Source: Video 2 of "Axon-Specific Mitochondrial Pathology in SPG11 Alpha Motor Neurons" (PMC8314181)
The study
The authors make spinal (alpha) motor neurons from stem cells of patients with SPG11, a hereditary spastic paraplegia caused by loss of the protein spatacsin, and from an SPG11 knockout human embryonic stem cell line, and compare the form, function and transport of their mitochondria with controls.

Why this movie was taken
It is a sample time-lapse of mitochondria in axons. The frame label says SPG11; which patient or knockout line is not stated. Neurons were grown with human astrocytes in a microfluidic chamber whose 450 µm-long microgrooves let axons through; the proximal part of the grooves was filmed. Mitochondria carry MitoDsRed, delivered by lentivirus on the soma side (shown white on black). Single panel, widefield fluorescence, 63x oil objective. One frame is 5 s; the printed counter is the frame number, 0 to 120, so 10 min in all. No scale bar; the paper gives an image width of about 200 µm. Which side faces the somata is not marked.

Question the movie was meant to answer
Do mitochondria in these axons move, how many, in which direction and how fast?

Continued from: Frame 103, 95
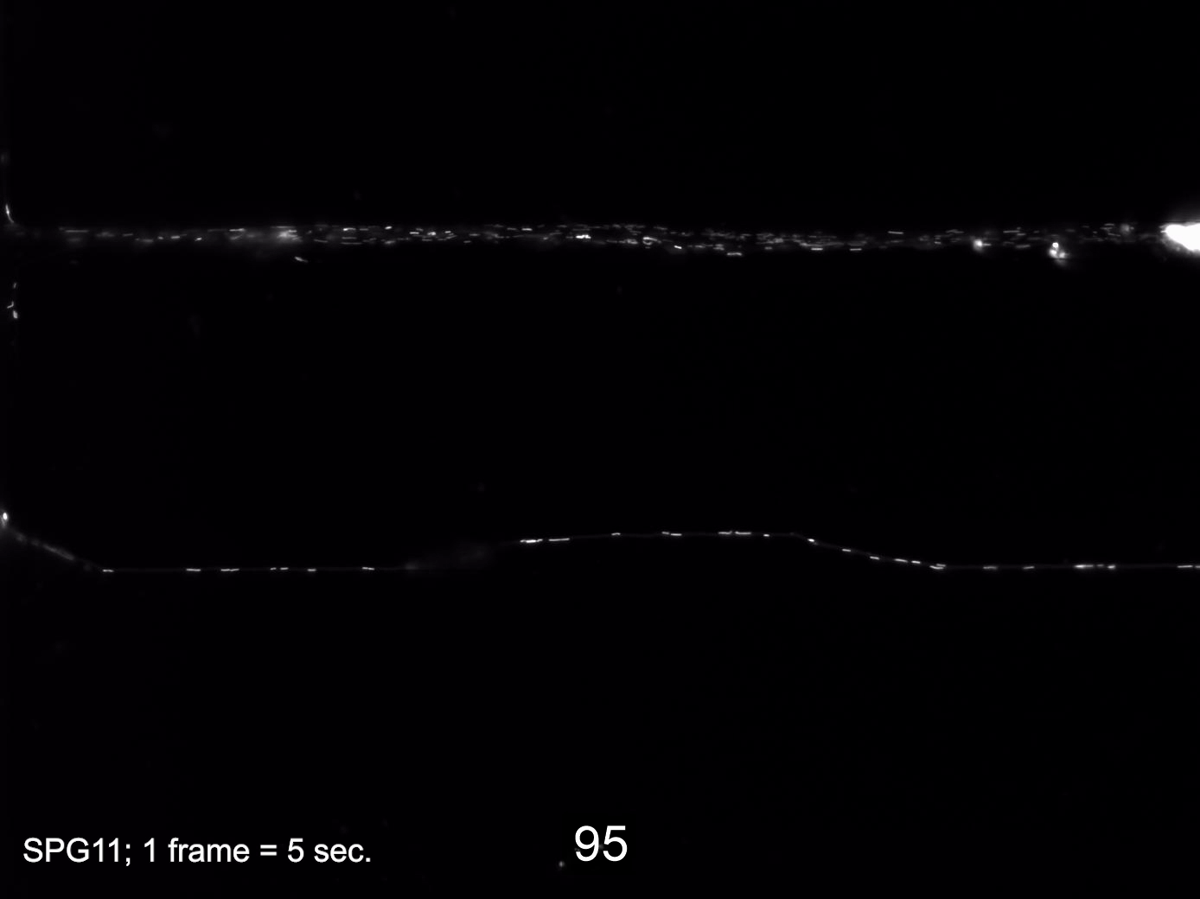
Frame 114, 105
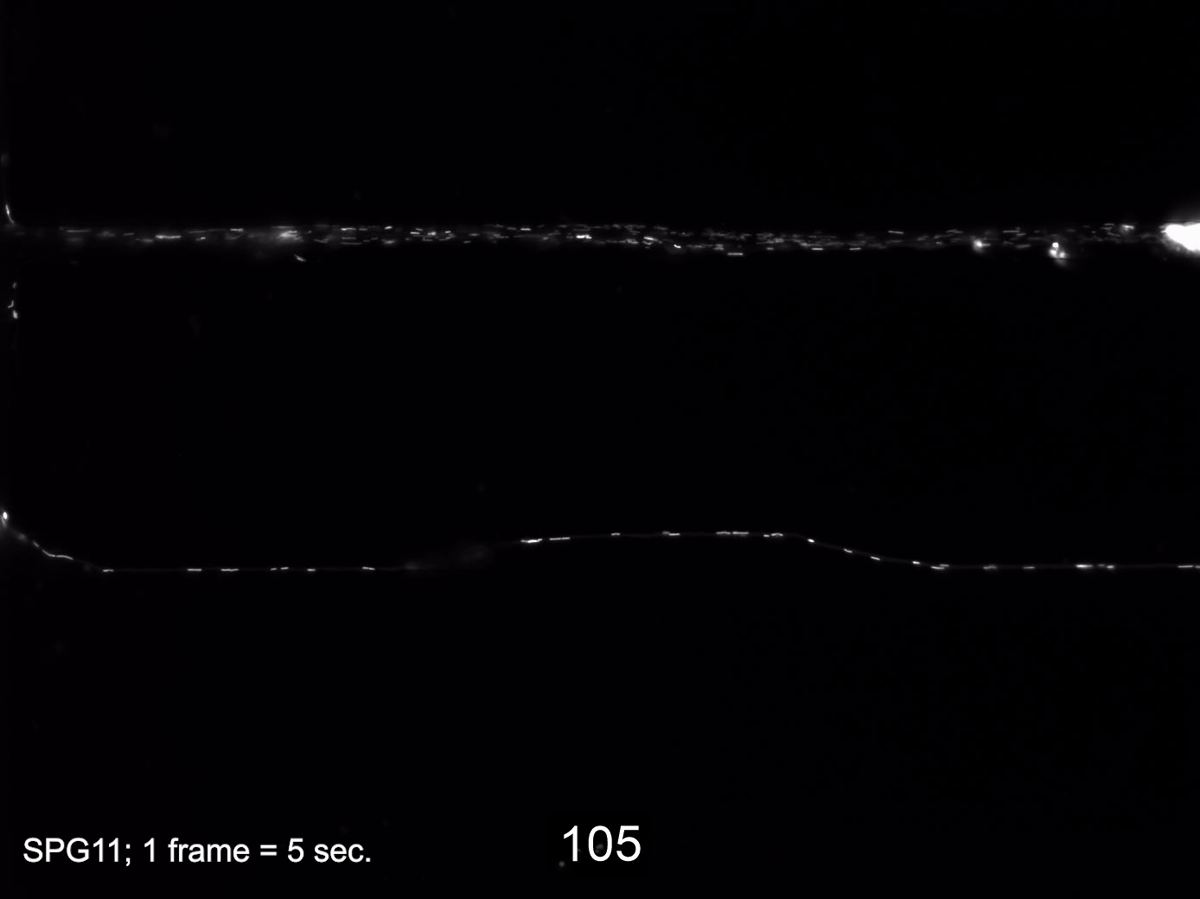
The axon keeps its third traveller running toward the turning edge, covering another 20 µm or so in 50 s, a mean of about 0.4 µm/s. It passes two parked mitochondria on the descending stretch, waits briefly beside the second, overlaps a third at the bend, and ends about 2 µm short of a fourth. The three it crossed keep their places and look as before, so passing still fits better than fusion. It is slower than on the earlier stretch, so motor disengagement or local contacts probably set its net speed; short waits lasting only two or three frames are weak evidence, because frame timing is uneven.

The first traveller remains stalled on its long neighbour, now for nearly 4 min. On the sloping entry segment an elongated mitochondrion becomes distinct at the end, but the axon's outline also changes there, so it may have come into focus.

The small, dim mitochondrion ahead of the third traveller gains another 5 µm or so toward the edge. Most others stay parked, and no clear opposite-direction run appears.

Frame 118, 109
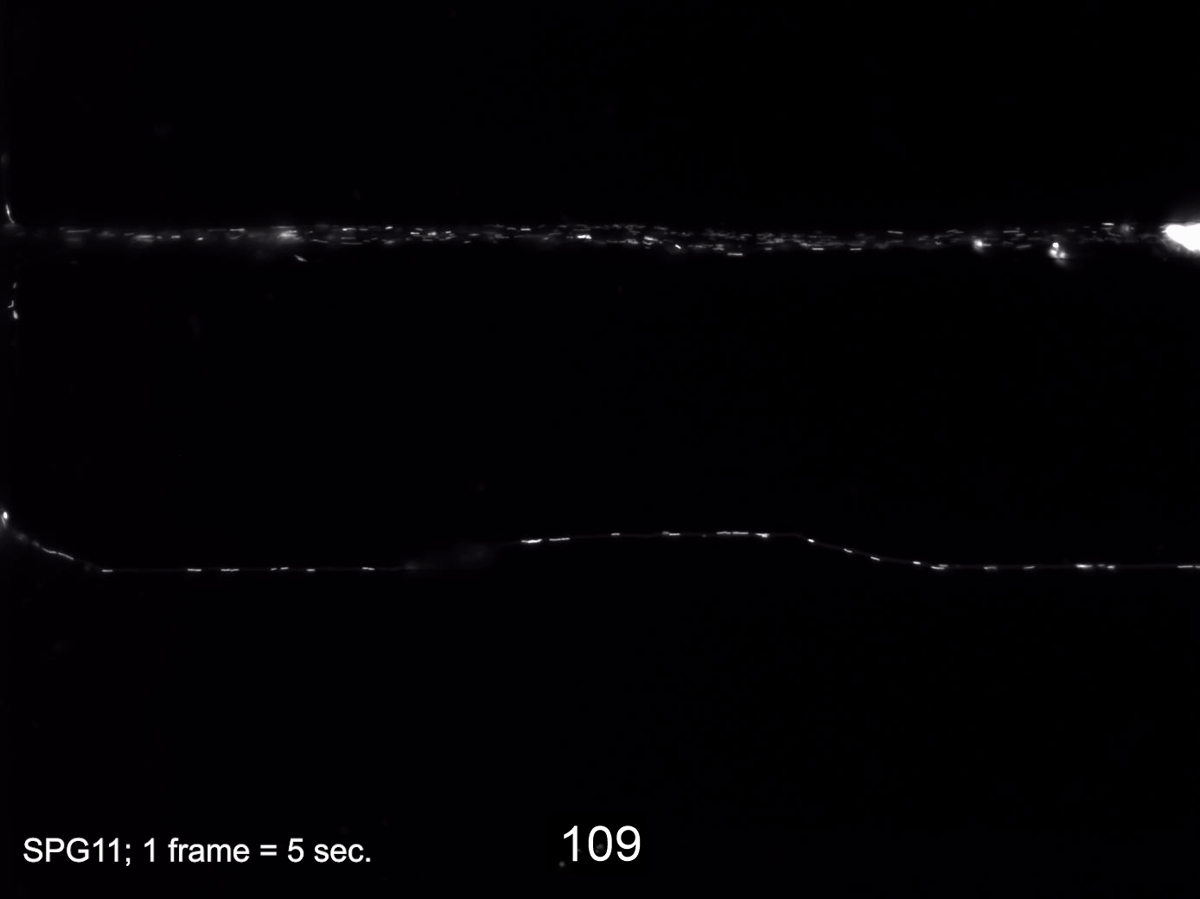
The axon's third traveller makes only a short advance in these 20 s. It closes the last 2–3 µm to the fourth parked mitochondrion, and by the end the two share one brighter MitoDsRed signal where two had been distinguishable. This is probably overlap, since it has passed earlier neighbours this way, but fusion cannot be ruled out until it emerges.

In the bundle, near the turning edge, a long bright signal separates over the last 10 s. Its edge-side part moves about 4 µm toward the edge, while two shorter mitochondria remain in the places and shapes they had before the long signal formed. A mobile mitochondrion had therefore probably been lying over two parked ones and has now gone on, so traffic in the bundle passes parked organelles as it does in the lower groove. Division of one long organelle is less likely.

The first traveller remains stalled, now for about 4 min. The elongated mitochondrion on the sloping entry segment stays put, so its earlier appearance was not the start of a clear run. Most others stay parked.

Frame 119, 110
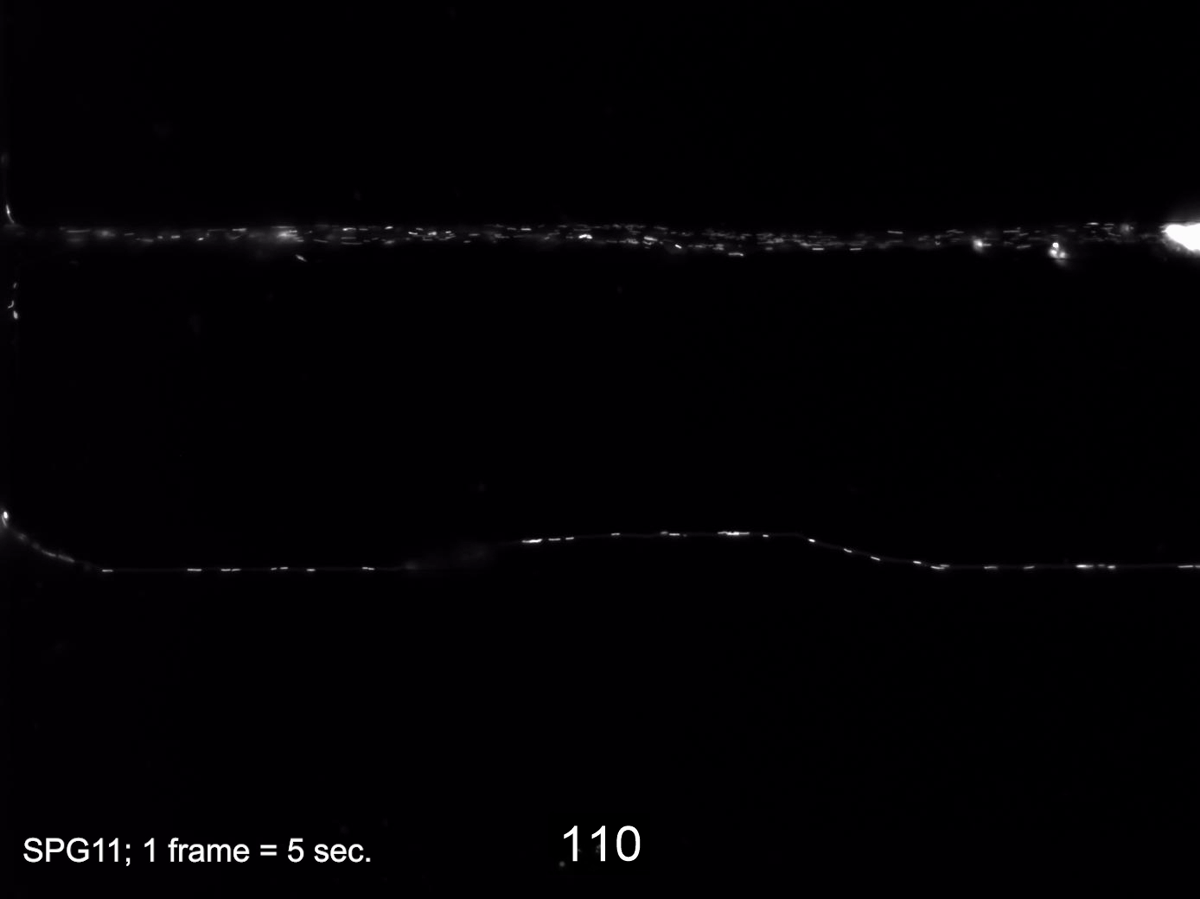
The third traveller was overlapping the fourth parked mitochondrion, not lastingly fused with it. In this single step it leaves and covers about 4 µm toward the turning edge, while a single shorter signal remains at the parked spot. It now bridges the gap between the next two parked mitochondria, making that stretch brighter. A swap with the parked organelle is still possible.

Just ahead, the small, dim mitochondrion moves about 3 µm the same way, stopping close to the next parked pair.

Nearer the blurred stretch, the farther of the two long mitochondria now appears as two short pieces about 1 µm apart. The far piece has shifted roughly 1 µm away from the edge. A notch had already marked this spot, deepening over the preceding half minute, so two closely aligned mitochondria are probably sliding apart; fission is not excluded. The nearer-edge long one, with the stalled first traveller, does not move.

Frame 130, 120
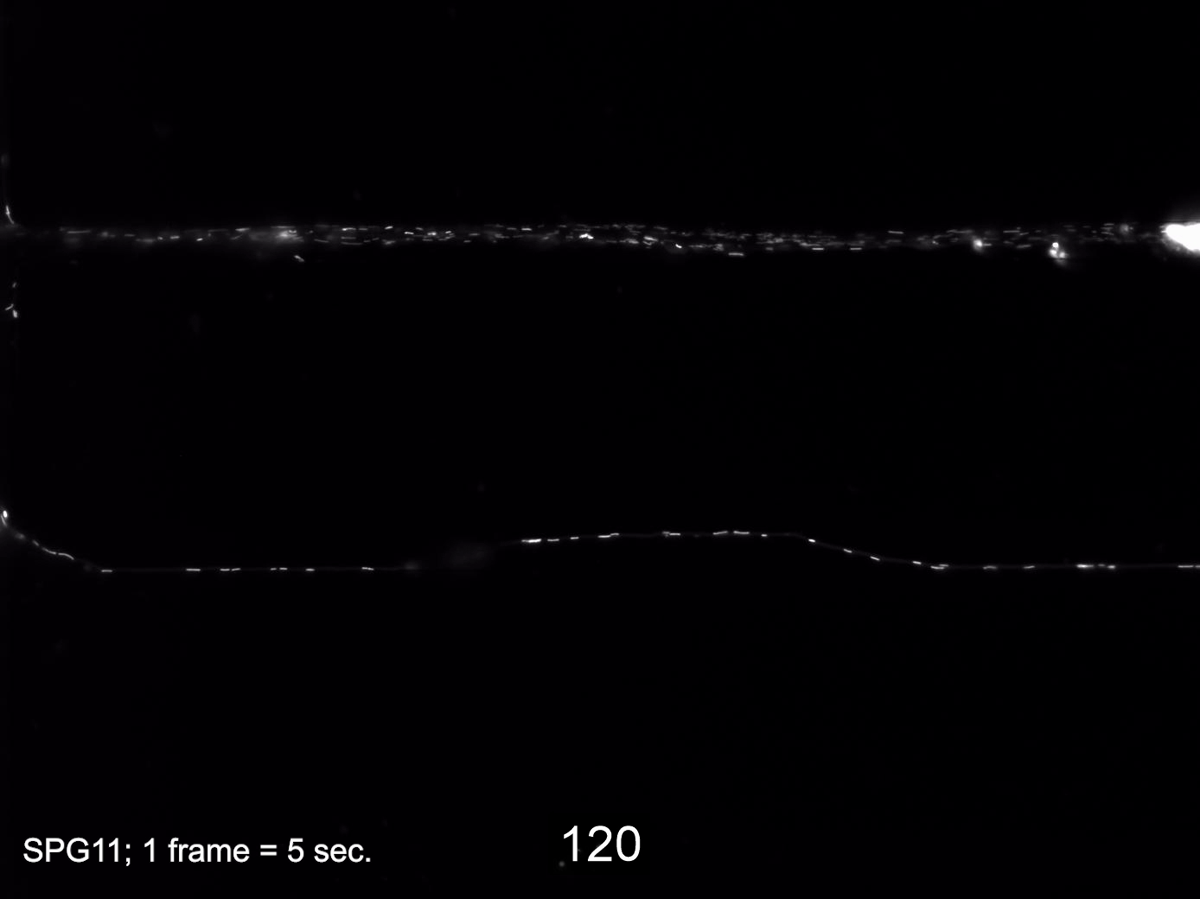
The third traveller moves on again and covers about 22 µm toward the turning edge in this final 50 s (mean 0.4 µm/s). It crosses the first parked pair slowly, bridges and briefly brightens the next, and then runs about 10 µm to lie against another parked mitochondrion. Both pairs remain, so passing still fits better than lasting fusion. After it has passed, one mitochondrion of the first pair shifts about 1.5 µm toward the edge and then partly back, as if briefly tugged, so parked organelles are held but not rigidly.

The two pieces of the farther long mitochondrion drift about 1 µm farther apart, leaving fission or separation open. The first traveller stays stalled, now for 5 min. In the bundle, two mitochondria also run toward the turning edge, probably by 10 µm or more each.

Over the 10 min, this SPG11 axon transported mitochondria both ways, but only a minority travelled. The longest and fastest runs went toward the turning edge, while those away from it were slower. One movie without a marked soma side shows neither a transport defect nor a proven retrograde bias.

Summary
Axons distribute mitochondria by parking most and letting motors carry a few along microtubules. Here MitoDsRed shows that SPG11 axons still do this, in both directions. In the lower groove most mitochondria kept their places for 10 min, probably anchored or without engaged motors. Three travelled far toward the edge where the axons turn in. The first left the far bend by clock 3, covered about 66 µm and stalled on a long parked mitochondrion from clock 60 to the end. The second, smaller one left the descending stretch by clock 15, overtook the first at clock 35 and reached the turning edge near clock 77, about 140 µm. The third entered at the far end at clock 80 and covered about 93 µm by clock 120. Opposite movers ran from the start: one went about 30 µm from beyond the far bend to the far end by clock 65, another crept about 30 µm from the entry by clock 95, and a third moved about 11 µm into the blurred stretch. Travellers usually passed parked mitochondria, which remained behind. Since one ran while another waited, and one overtook the other, control is probably local to each organelle. In the crowded upper bundle only a few runs, in both directions, could be followed.

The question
Largely yes. Mitochondria do move: in the lower groove three bright long-range travellers toward the turning edge and three opposite movers, plus a few small dim ones, against roughly 35 parked signals, so a minority. Net speeds toward the edge, pauses included, were about 0.45 µm/s for the second and third, up to about 0.7 µm/s over a minute. Opposite movers averaged only about 0.05–0.15 µm/s, although one bundle mitochondrion going that way averaged about 0.3. Single-step speeds are not reliable: in all grooves, and in the control sample too, mitochondria step farthest in every fifth frame and little in the next two, so the true frame spacing is probably uneven. The turning edge looks like a groove mouth, and the proximal part of the grooves was filmed, so it is probably the soma side and the long runs probably retrograde, but no marker confirms this. The control sample shows movement both ways in crowded bundles and no net drift toward its groove mouth; one field of each cannot show whether SPG11 changes transport.

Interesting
First, the smaller second traveller passed the larger first one while that waited on a parked mitochondrion. Local anchoring or motor number on each organelle could explain it. The overtaking rests on matching MitoDsRed signal before and after one step, so it is fairly but not fully certain. Photoactivate single mitochondria, and image syntaphilin and motors with them.

Second, the first traveller stalled for 5 min on one long mitochondrion, while the adjacent long one, already notched, separated into two pieces at clock 110. Capture or fusion, and sliding apart or fission, could be involved. The stall is fairly certain, the mechanism is not. Photoactivatable matrix GFP would reveal content mixing; evenly timed, faster imaging with labelled Drp1 would test fission.

Third, runs toward the turning edge were faster and longer than opposite ones. This could reflect a real retrograde bias, perhaps weaker kinesin-driven transport; other work found fewer anterogradely moving synaptic vesicles and lower kinesin expression after spatacsin loss (PMC4140466). Chance is as likely with so few movers. Mark the soma side, track many axons in SPG11 and control lines, and inhibit kinesin or dynein separately.

